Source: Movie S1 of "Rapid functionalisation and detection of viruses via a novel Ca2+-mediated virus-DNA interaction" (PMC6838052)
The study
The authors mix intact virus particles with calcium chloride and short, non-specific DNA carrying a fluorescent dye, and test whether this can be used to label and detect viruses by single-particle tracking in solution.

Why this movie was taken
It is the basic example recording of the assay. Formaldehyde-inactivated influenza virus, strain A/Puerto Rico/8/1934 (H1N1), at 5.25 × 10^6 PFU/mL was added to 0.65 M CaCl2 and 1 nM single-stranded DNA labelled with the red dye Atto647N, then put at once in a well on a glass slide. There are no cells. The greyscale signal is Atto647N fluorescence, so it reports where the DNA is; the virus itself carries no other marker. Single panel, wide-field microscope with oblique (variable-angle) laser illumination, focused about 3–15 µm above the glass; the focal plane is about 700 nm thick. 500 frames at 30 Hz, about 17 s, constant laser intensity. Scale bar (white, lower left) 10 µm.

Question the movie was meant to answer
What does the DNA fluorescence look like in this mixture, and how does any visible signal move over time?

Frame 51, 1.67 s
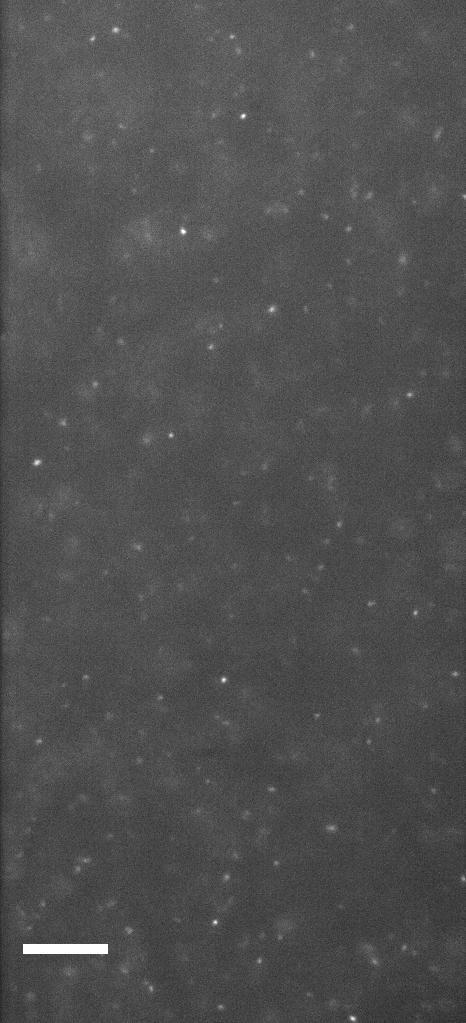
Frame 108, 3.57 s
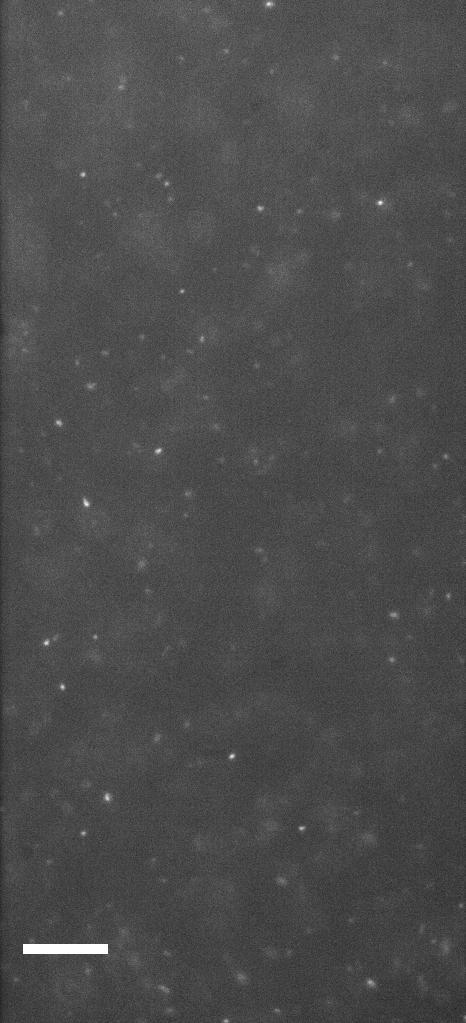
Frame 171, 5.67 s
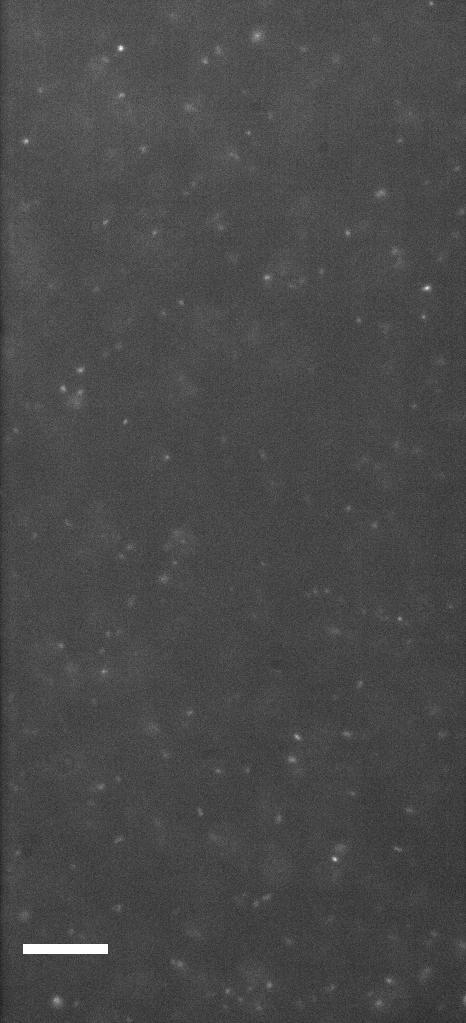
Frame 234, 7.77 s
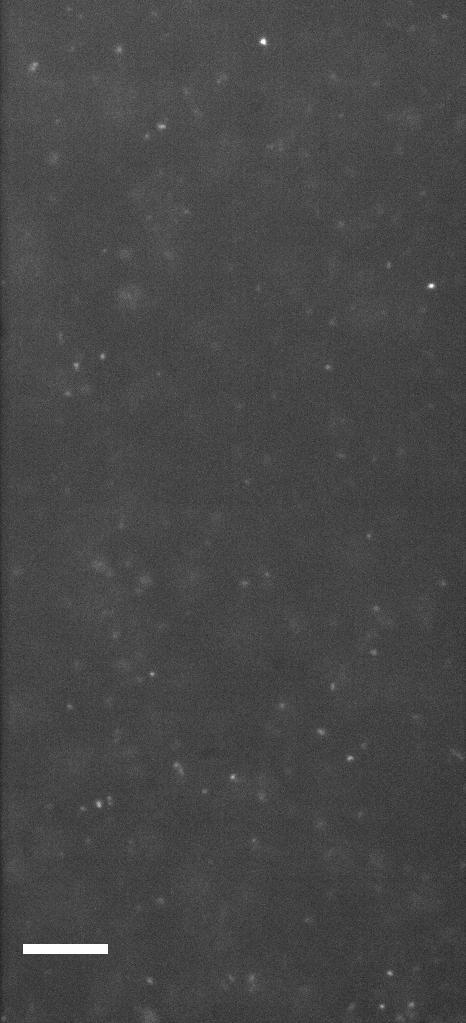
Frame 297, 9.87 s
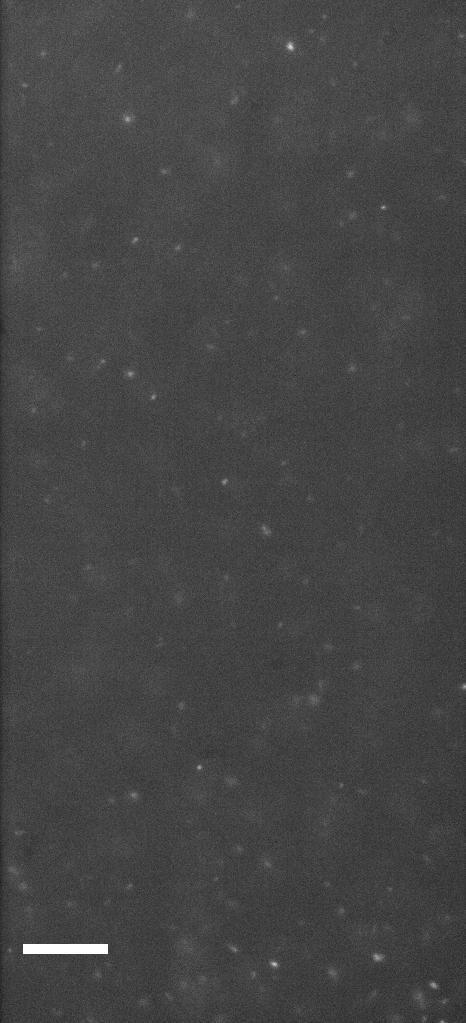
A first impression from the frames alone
A bright DNA carrier barely moves for nearly 3 s, then wanders away. Seen: at 5.20, 5.67, 6.13, 6.63, 7.10, 7.57, 7.77 and 8.03 s, sharp or blurred, the upper-edge carrier stays within about 1 µm; it shifts more than 1 µm by 8.53 s and about 3 µm overall by 9.93 s. Estimated from contact-sheet positions, its steps at roughly 0.4 s spacing give only about 0.2 µm²/s, against about 1 µm²/s from frame-to-frame steps in the notes. The notes called the small net displacement partly chance return, but the intermediate positions are close too. The right-edge carrier is also within a few µm at 4.27-5.67 s and again at 7.57-8.03 s, although I cannot link it through the gap. Inference: either the carrier is transiently confined (for example linked to a larger, dim DNA-calcium-virion network), or localisation error on blurred spots inflates short-lag mobility, so the carrier is larger than estimated.

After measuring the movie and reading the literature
A bright virus clump lingers, cause unresolved
One unusually bright, slow DNA-coated particle, probably a virus clump, stayed within about 1.8 µm for nearly three seconds and then moved away; a lucky stretch of random motion is somewhat more likely than real holding, but one movie cannot settle it.

Short fluorescent DNA coats influenza virions when calcium is present, so each moving spot should be a virion or a clump. The first reader saw one bright carrier near the top edge barely move for about three seconds, then leave, and suggested either holding by a hidden network or measurement error that disguises a larger particle.

What is seen. The stay exists but is looser than stated: 74% of frames 157-242 lie within 1 µm of the start, the largest excursion is 1.77 µm, and the centre slides about 1 µm. Apparent diffusion falls from 0.57 µm²/s between frames to 0.14 at 1.5 s, and a second tracker agrees. Afterwards (frames 229-300) it is flat near 0.6. This is 1 of 29 automatic tracks of at least 45 frames; 4 of 98 shorter-allowed tracks show an equal or stronger fall. The right-edge carrier is not confirmed because its link is weak and its full path hardly bends.

Against my reading. I first said that trapping explains this no better than chance. That came from one trap strength and was wrong. Loose traps with a drifting centre reproduce both observed ratios in up to 28-37% of runs; free walks do so in 0-1.2%. For a window fixed beforehand, free diffusion has p of 0.0007-0.01. Searching this track alone gives 0-0.107.

For my reading. The case was selected from many. Correcting over 29 long tracks gives 0.055-0.22, and over 98 gives 0.22-0.88. A compact stay somewhere in a path this long is common at D=0.55 (39-55%) but uncommon at D=1.0 (2-5%). The rest of the field diffuses freely in the same seconds. I therefore put chance at about 55% and true holding at about 20%.

Measurement error alone does not explain the fall: fit error is about 12 nm and sharp frames remain fast at short lags. Blurred frames are somewhat faster, and rotation of an irregular clump was not tested, so a partial contribution stays open. The carrier moves at about half the pooled speed, which suggests a clump about 0.65 µm across (inference).

The paper assumes unconfined diffusion and reports bright aggregates in other strains, without a pause or an MSD plot in the passages read. Supplementary images could not be opened. Methods papers warn that short single tracks mislead. What remains is one unexplained lingering particle; a repeat movie with a marker for any network would decide.

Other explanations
1. Real transient holding (tether, dim network, or slow partner), about 22%. For: drifting-trap simulations fit far better than a free walk in this window; the bend survives in well-fitted frames (E<0.05 µm: 0.50 to 0.13); low long-lag values in parts of the right-edge path. Against: one clear case in 29; the centre moves about 1 µm, so a fixed anchor is unlikely; focus keeps changing; nothing visible holds it, though only DNA is labelled.
2. Rotation or shape change of an irregular aggregate shifting the intensity centre, about 13% as an important contributor. For: elongated spot in some frames; extra noise of 70-80 nm makes free walks more compatible (scan p up to 0.107). Against: about 0.3 µm wobble is needed for the whole bend (inference), and frames 229-300 are flat. Not directly tested.
3. Localisation error inflating short-lag mobility, about 4% as main cause. Median fit error 12 nm; step covariance -0.0005±0.0046 µm²; noise-corrected D 0.55. Sharp frames give 0.42-0.58 at lags 1-8. Adverse: frames with larger blur move faster, 0.59±0.08 against 0.42±0.06; sigma correlates with x and y (-0.32, 0.30); covariance error allows up to about 80 nm of noise. A contribution is not excluded.
4. Identity swap in blurred frames, about 5%: the disc is visible in most of 213-227 and the bend precedes them (157-185: 0.39 to 0.11).
5. Flow, stage or focus drift, about 1%: mean motion 0.16-0.56 µm/s, SE 0.17, and other particles diffuse normally.

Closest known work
Nearest opened: PMC6838052 (source): same preparation; reports diffusing virions and small, bright aggregates (circled in other strains); does not report a carrier that lingers. PMC13056362, aTrack (passages opened): random motion and localisation error make confinement hard to classify, confined tracks must be long, and multiple-testing correction is essential; same problem, other samples. PMC4334513 (passages opened): single-track MSD under about 300 points is unreliable if error is unknown; same warning, simulated paths. Abstracts only: PMC11354962, MSD review; PMC3337278, temporary confinement on membranes; PMC4198190, influenza in mucus, a real gel. Left as new: only one unexplained lingering carrier, not an established mechanism.

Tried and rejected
Rejected as main cause: global drift, field-wide mobility change in frames 157-242, localisation error alone, identity swap alone. Corrected: my earlier statement that a trap fits no better than chance is withdrawn after a check. Not usable: integrated brightness, because of clipping at 255 and defocus. Not pursued: higher D (about 1.25) in frames 402-499, because the link through dim frames 301-363 is insecure.

